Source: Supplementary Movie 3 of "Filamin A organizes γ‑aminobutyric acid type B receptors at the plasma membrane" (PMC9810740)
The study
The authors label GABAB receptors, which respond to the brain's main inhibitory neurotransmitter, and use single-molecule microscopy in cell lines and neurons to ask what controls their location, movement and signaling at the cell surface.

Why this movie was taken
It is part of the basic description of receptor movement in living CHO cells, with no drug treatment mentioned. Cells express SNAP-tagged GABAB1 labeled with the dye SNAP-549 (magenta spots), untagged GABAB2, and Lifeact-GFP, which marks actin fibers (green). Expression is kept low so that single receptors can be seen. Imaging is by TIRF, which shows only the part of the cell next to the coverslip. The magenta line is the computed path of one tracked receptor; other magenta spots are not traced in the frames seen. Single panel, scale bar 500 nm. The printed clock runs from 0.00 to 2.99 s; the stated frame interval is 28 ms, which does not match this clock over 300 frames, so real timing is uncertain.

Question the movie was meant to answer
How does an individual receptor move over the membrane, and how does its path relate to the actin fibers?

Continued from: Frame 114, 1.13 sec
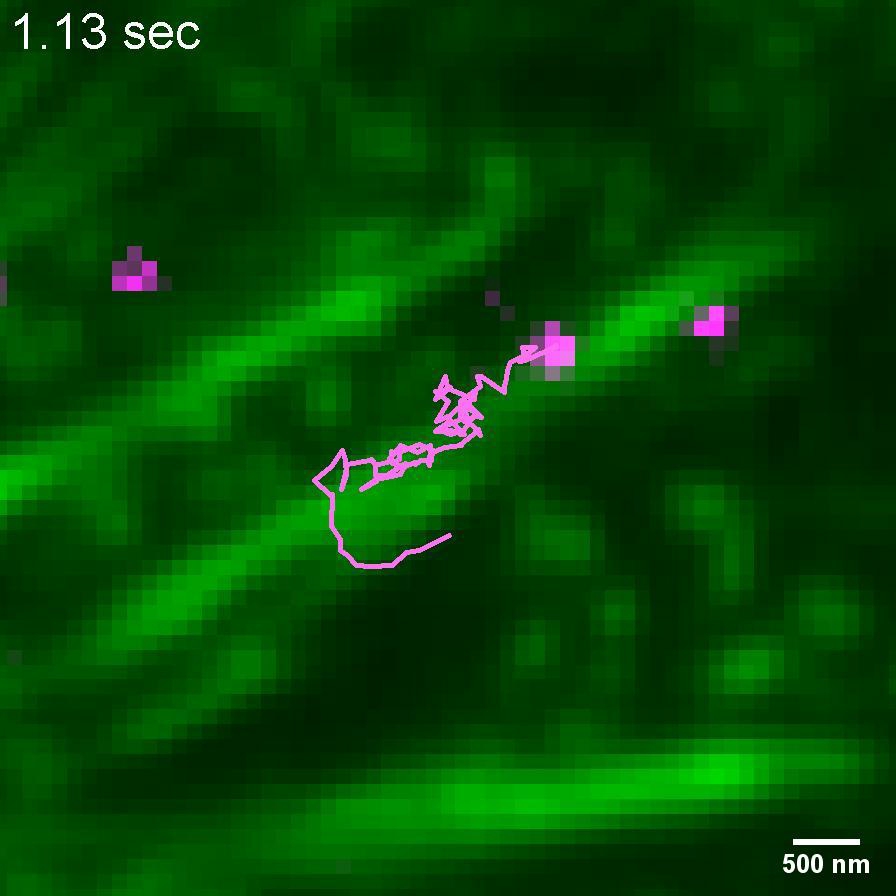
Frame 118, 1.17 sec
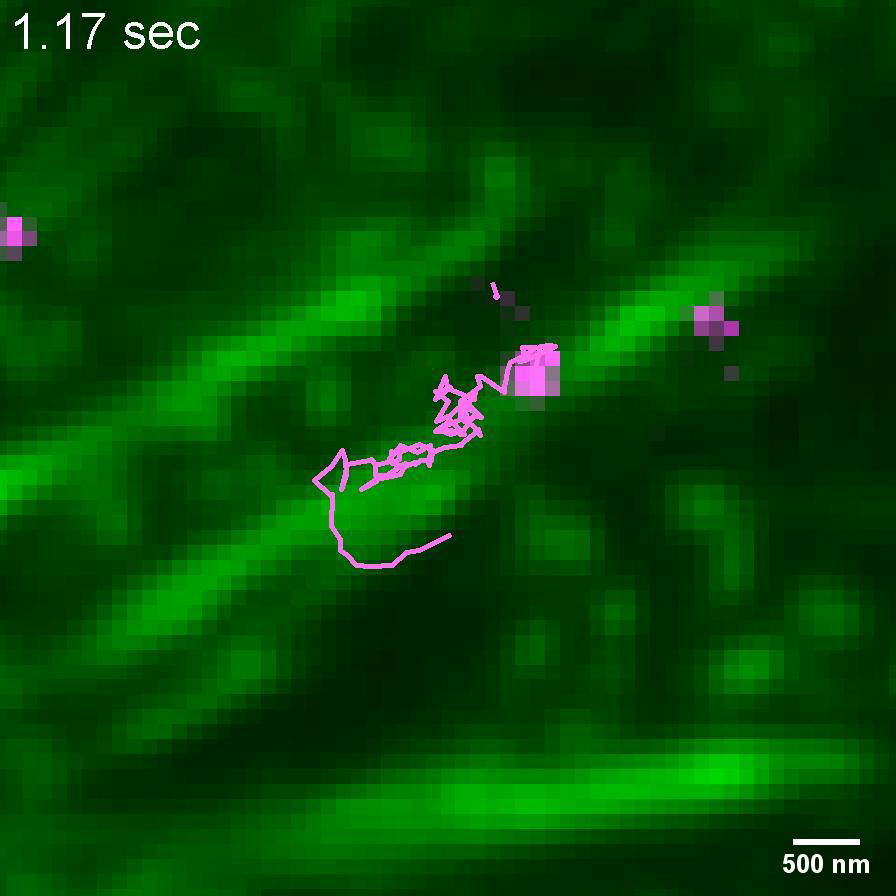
The tracked receptor stops advancing along the middle bundle and doubles back, as diffusion predicts and steady transport along actin would not. It first shuffles within roughly 150–200 nm, then shifts sideways onto a dimmer stretch of the bundle, ending about 250 nm from where it began. The pause could be a new holding site, but four steps cannot separate that from a random reversal.

A second, very faint receptor in the dim gap between the bundles, about 700 nm away, now gains its own path, with a first step of roughly 100 nm. Weak signal was already flickering there, so this is probably new detection of a dim receptor rather than its arrival.

The receptor farther along the bundle flickers but remains held. Near the field's far edge, two receptors appear in the same frame, one at the edge and one inside, so the earlier apparent 900 nm jump was more likely two different molecules. The inner one vanishes, returns in place and vanishes again, probably by dye blinking.

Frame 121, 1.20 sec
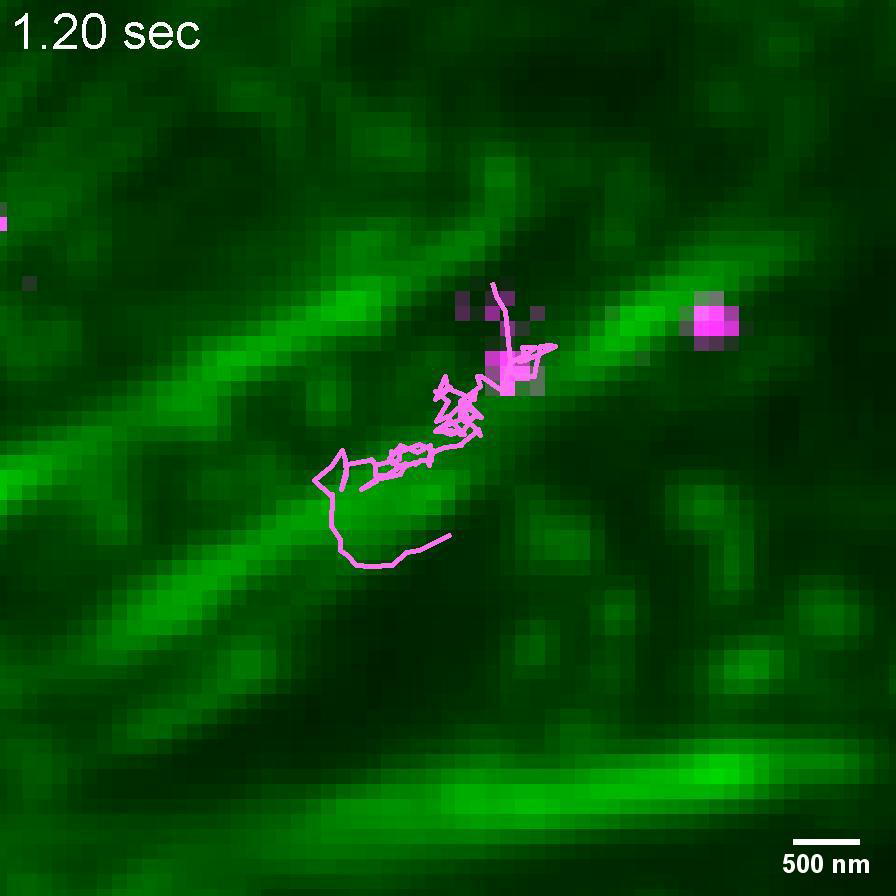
The tracked receptor drifts back over its own route, moving roughly 200 nm toward the gap-side flank of the middle bundle. This extends the reversal and further weakens any idea of steady transport along actin. Meanwhile, the second path runs from the dim gap straight toward it, in steps of about 100–250 nm, until the two paths meet.

Diffusing receptors can meet by chance, and GABAB heterodimers are known from other work to form larger oligomers, but this meeting does not show binding. The joint spot is not clearly brighter, and faint signal remains near the second path's origin. The tracker may have linked weak, flickering signal to the bright receptor, so my reading of a second dim receptor is less secure. Lasting joint movement or a stable rise in signal would support a pair.

The receptor farther along the bundle brightens without moving, so it flickers but still appears held. The receptor at the far edge slips partly out of the field.

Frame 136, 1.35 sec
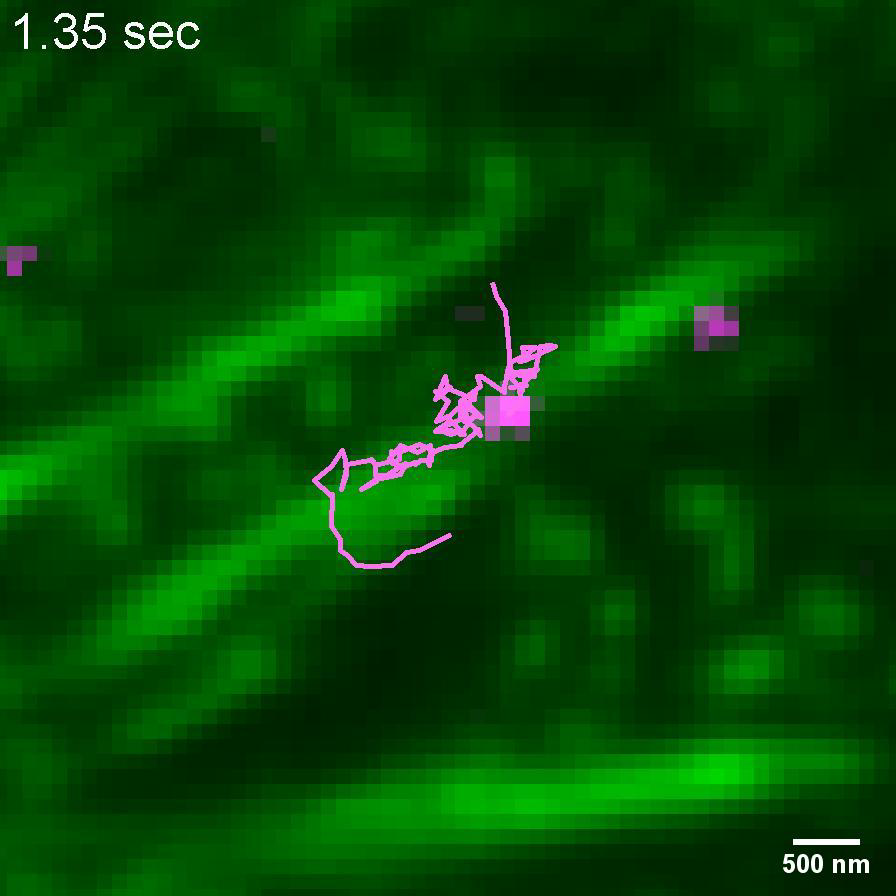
The tracked receptor stays local again, this time over the dimmer stretch of the middle actin bundle. For about nine frames it shuffles within roughly 200 nm, then it drifts unevenly about 300 nm back along the bundle, ending at the border of its second holding zone. Early in the movie it covered similar distances in a few frames, so transient restraint is again plausible, though diffusion also produces pauses and returns. Coming back to this region argues further against directed transport along actin.

The meeting does not resolve into a demonstrable pair. Only one compact spot continues, with no clear sustained rise in signal, and the faint signal in the gap has mostly faded. A second receptor could have joined, but dye blinking or mistaken linking of weak signal explains this equally well.

The receptor farther along the bundle repeatedly brightens and dims but stays within about 100 nm, still apparently held. The far-edge receptor wanders back into the field.

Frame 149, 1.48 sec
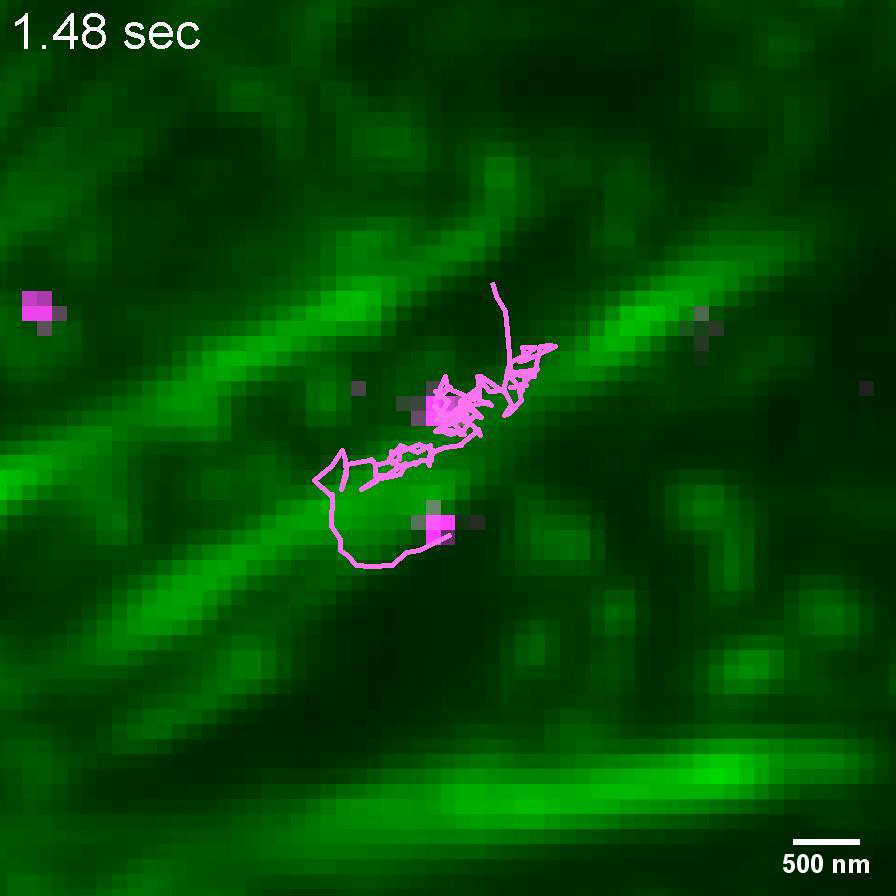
The tracked receptor re-enters its second holding zone and is retained there again. Over the first half dozen or so frames it covers a few hundred nanometers back into the zone. It then folds its path over the old one within about 400 nm, ending about 500 nm from where the interval began, on the bundle's gap-side flank. Repeated residence in one patch suggests a local feature that outlasts a single visit, such as a compartment formed by fine cortical actin or a weak binding site. Still, two-dimensional random walks often revisit ground, so one return is not proof.

Another receptor appears abruptly beside the middle bundle, on the flank where the tracked receptor started and within about 100 nm of that point. Recovery from a dye dark state is the simplest explanation; rapid entry or vesicle delivery cannot be excluded from one frame.

The receptor farther along the bundle fades almost to background for about fourteen frames, but faint signal keeps returning nearby, so blinking is likelier than escape. The far-edge receptor wanders about 400 nm, remaining mobile.

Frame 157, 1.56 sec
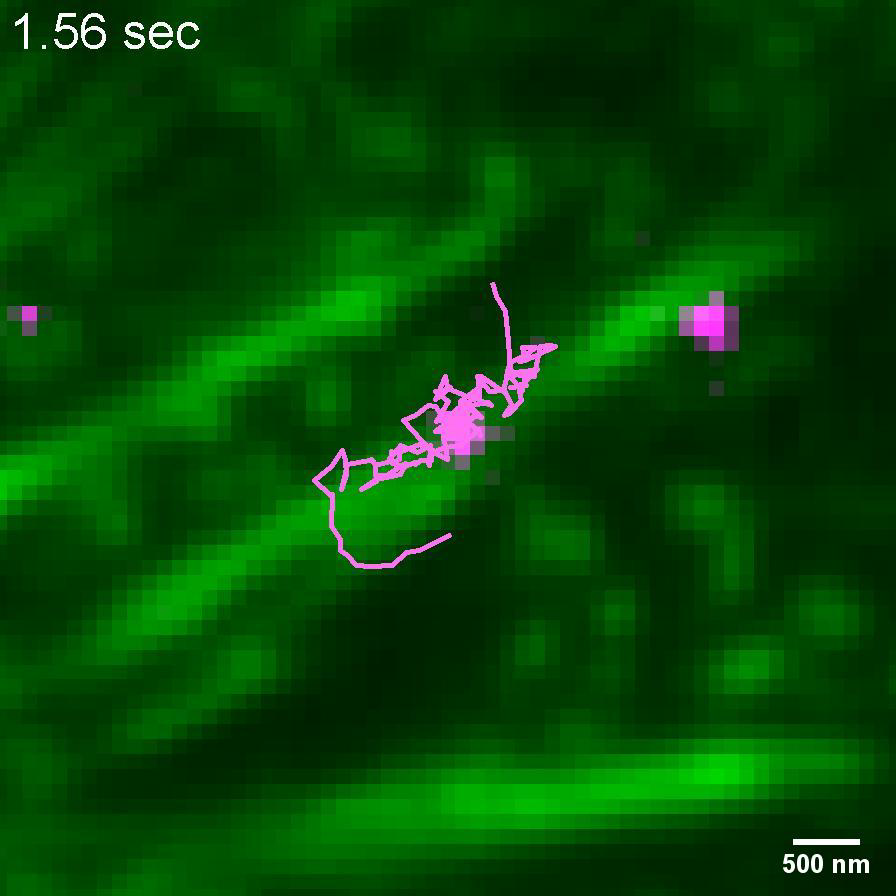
The tracked receptor briefly leaves its second holding zone, then returns within a few frames. It wanders roughly 250–300 nm toward the dim gap, turns sharply back with one step of nearly 300 nm, passes over the gap-side flank of the middle bundle and settles into the already folded part of its path, where its latest displacement is small. Leaving shows that it is not anchored there, and the quick return adds modestly to the case for a local trap, such as a leaky compartment in fine cortical actin or a weak binding site. Ordinary recrossing by diffusion remains possible.

The receptor that appeared on the bundle's starting flank is gone in the next frame, so it was probably a dye flash or a brief contact of label with the surface, and vesicle delivery now looks unlikely. The receptor farther along the bundle flares again without moving, confirming blinking rather than escape. The far-edge receptor dims and stays within about 200 nm, so its mobility also varies.

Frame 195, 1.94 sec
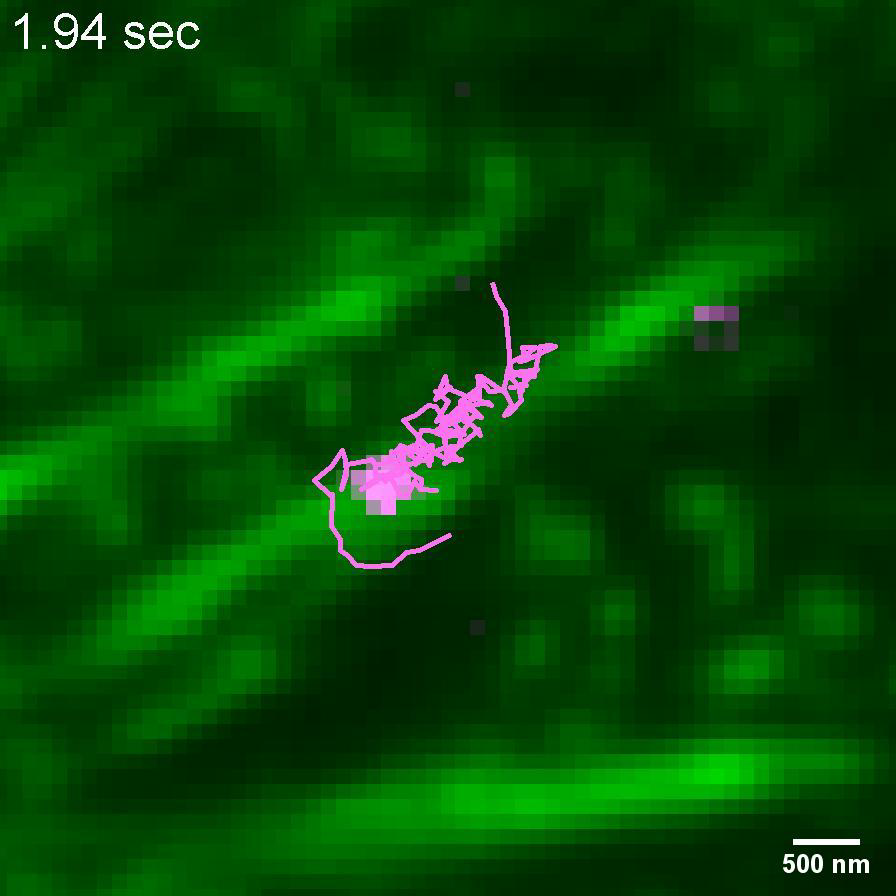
The tracked receptor leaves its second holding zone and returns to the stretch of the middle actin bundle it explored early in the movie. It first ranges a few hundred nanometers across the zone, touching both the bundle's flank and the dim gap. It then moves back along the fiber and spends the second half of the interval within roughly 300 nm on the broadened part of the bundle, apart from a short excursion along the axis and back. It ends about 700 nm from where it began.

Lingering again near its first holding area suggests local features that outlast a visit, such as compartments or weak binding sites linked to actin. Diffusion along a corridor bounded by barriers would also bring it back, and so could an unrestrained random walk. The reversal again argues against directed transport.

The spot looks brighter here, but overlap with bright actin signal makes this weak evidence for receptor pairing. The receptor farther along the bundle flickers in place, still apparently held. The far-edge receptor reaches the field's border and disappears, probably by moving out.

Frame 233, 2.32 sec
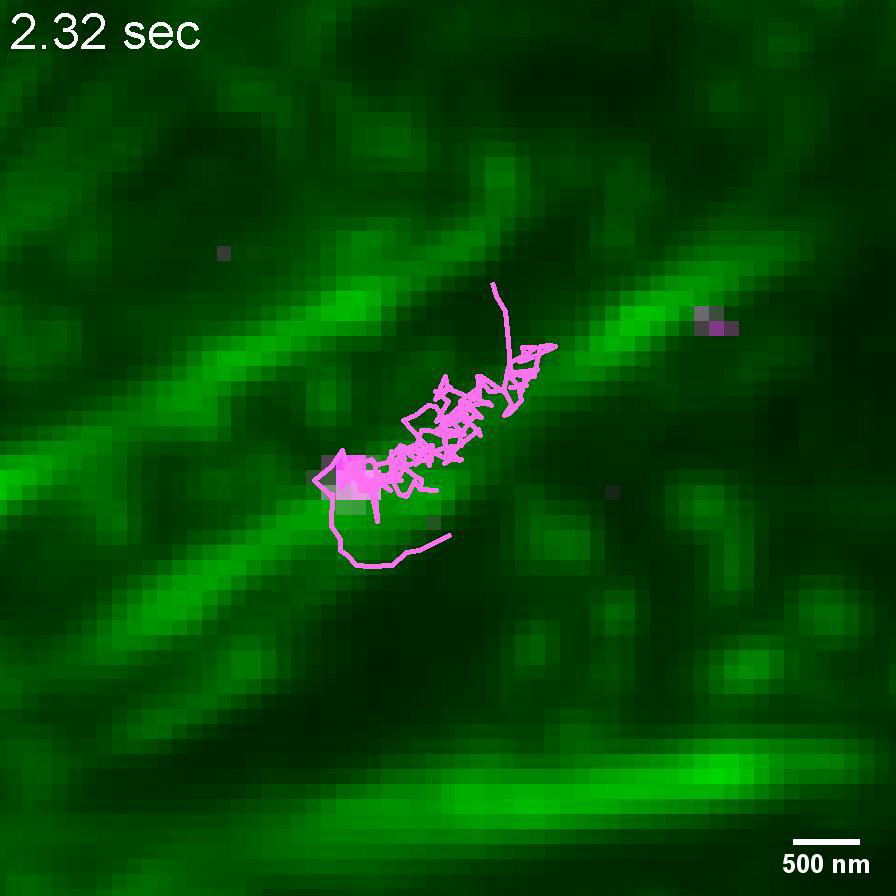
The tracked receptor stays for the whole interval in the area where it first slowed, over the broadened part of the middle bundle and its gap-facing flank. In nearly forty frames its path folds mostly within 300-400 nm and its net shift is only about 200 nm, whereas early on it could move 250 nm in one frame. This is its longest stay so far, which strengthens the case for temporary confinement near actin.

It is still mobile. Midway, in a single frame, it darts about 170-240 nm across the bundle's axis onto the shoulder facing its starting side, then comes straight back, and afterwards moves to the gap-side flank and partly back. The axis is therefore passable here, although the receptor does not settle beyond it. Such roaming suits a leaky compartment in the cortical actin better than rigid anchoring, though brief, repeated binding could also produce it.

Its signal looks weaker on the flank than over the fiber, supporting actin overlap, not pairing, as the source of the earlier brightening. The receptor farther along the bundle flickers but remains within about 100 nm, still apparently held.

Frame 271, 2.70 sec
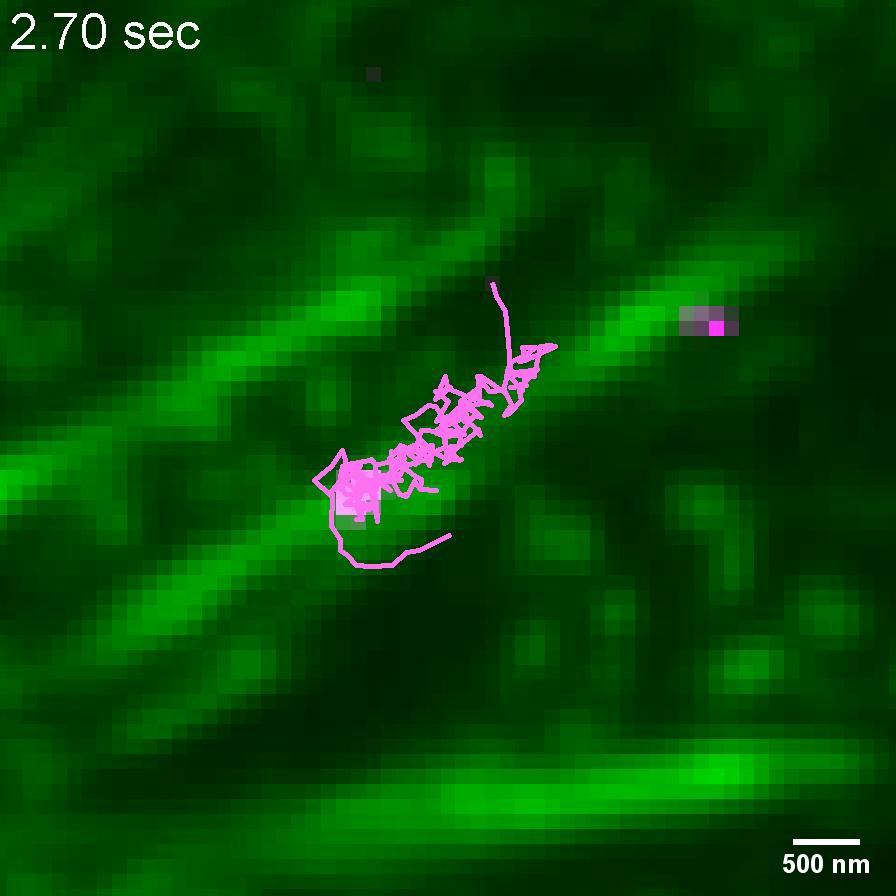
The tracked receptor remains trapped where it was, over the broadened part of the middle actin bundle, now for most of the last hundred or so frames. It first shifts toward one side of this patch, then crosses roughly 300 nm onto the fiber and comes partly back, ending only about 100 nm from where this interval began. With steps as large as its early ones, unrestrained diffusion over nearly forty frames would typically carry it close to a micrometer, so confinement is now the better explanation than chance, for this one molecule.

Because it keeps roaming and filling in the same patch, a corral bounded by cortical actin fits better than one rigid anchor; rapid rebinding to several nearby sites remains possible. The movie does not show which molecule restrains it.

The receptor farther along the bundle brightens and dims several times but stays within about 100 nm, so it still appears more tightly held than the tracked one.

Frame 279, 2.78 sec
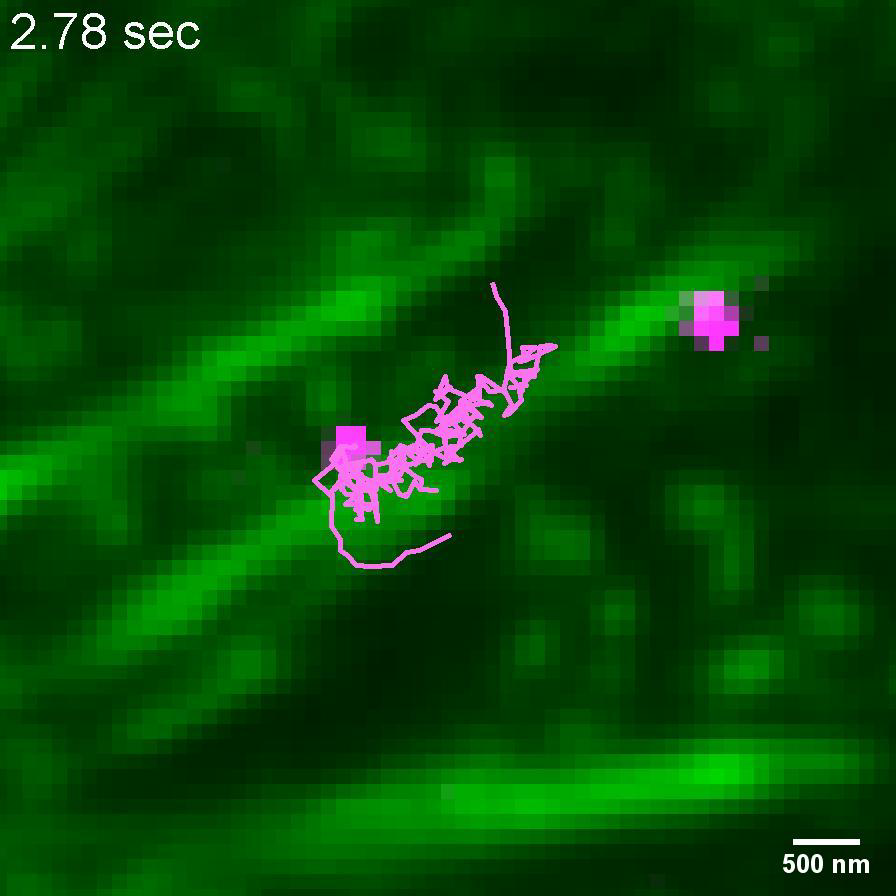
The tracked receptor abruptly moves out of the core of its holding area. It jitters within roughly 100-150 nm on the middle bundle for the first half dozen frames, then shifts about 400 nm within two frames across the bundle's flank to the edge of the dim gap. There it pauses, moving only about 50 nm over the last two frames. Long staying followed by a quick jump is what hop diffusion through a leaky actin corral, or release from a brief binding partner, would produce. The jump matches its early mobility, so the receptor probably never lost its ability to diffuse and was only restrained locally. It has reached the outermost tip of its earlier path here, so this may be another excursion rather than an escape.

The receptor farther along the bundle fades, then flares without moving, so it still appears held. Another receptor shows briefly at the field's far corner, then disappears, by moving out or by blinking.

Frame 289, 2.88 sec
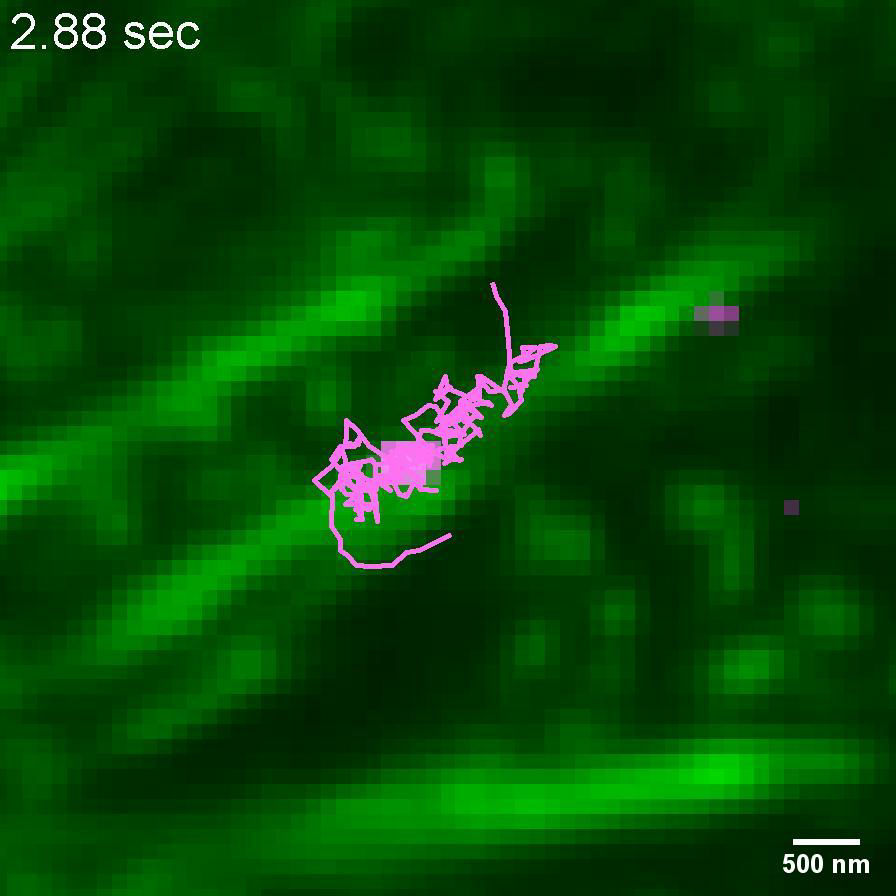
The tracked receptor returns to the middle actin bundle but not to the patch it left, so the jump to the flank was the exit from that patch. For about eight frames it lingers at the edge of the dim gap, moving within roughly 200-250 nm and reaching a little past its earlier limit. It then moves about 350-400 nm within two frames back over the fiber, rejoining it about 400 nm along from the patch where it had just been confined, on ground it folded over early in the movie.

A pause, a quick move and another pause fit hopping between neighboring small compartments in the cortical actin. Brief binding at one site, release and capture at another would look similar, and a pause this short could also be chance. Because it lingered in the gap, restraint need not depend on the visible bundle; unresolved mesh may contribute. Rejoining the same bundle adds to the evidence for local roaming rather than directed transport.

The receptor farther along the bundle dims, recovers and dims again while staying within about 100 nm, so it still appears held.

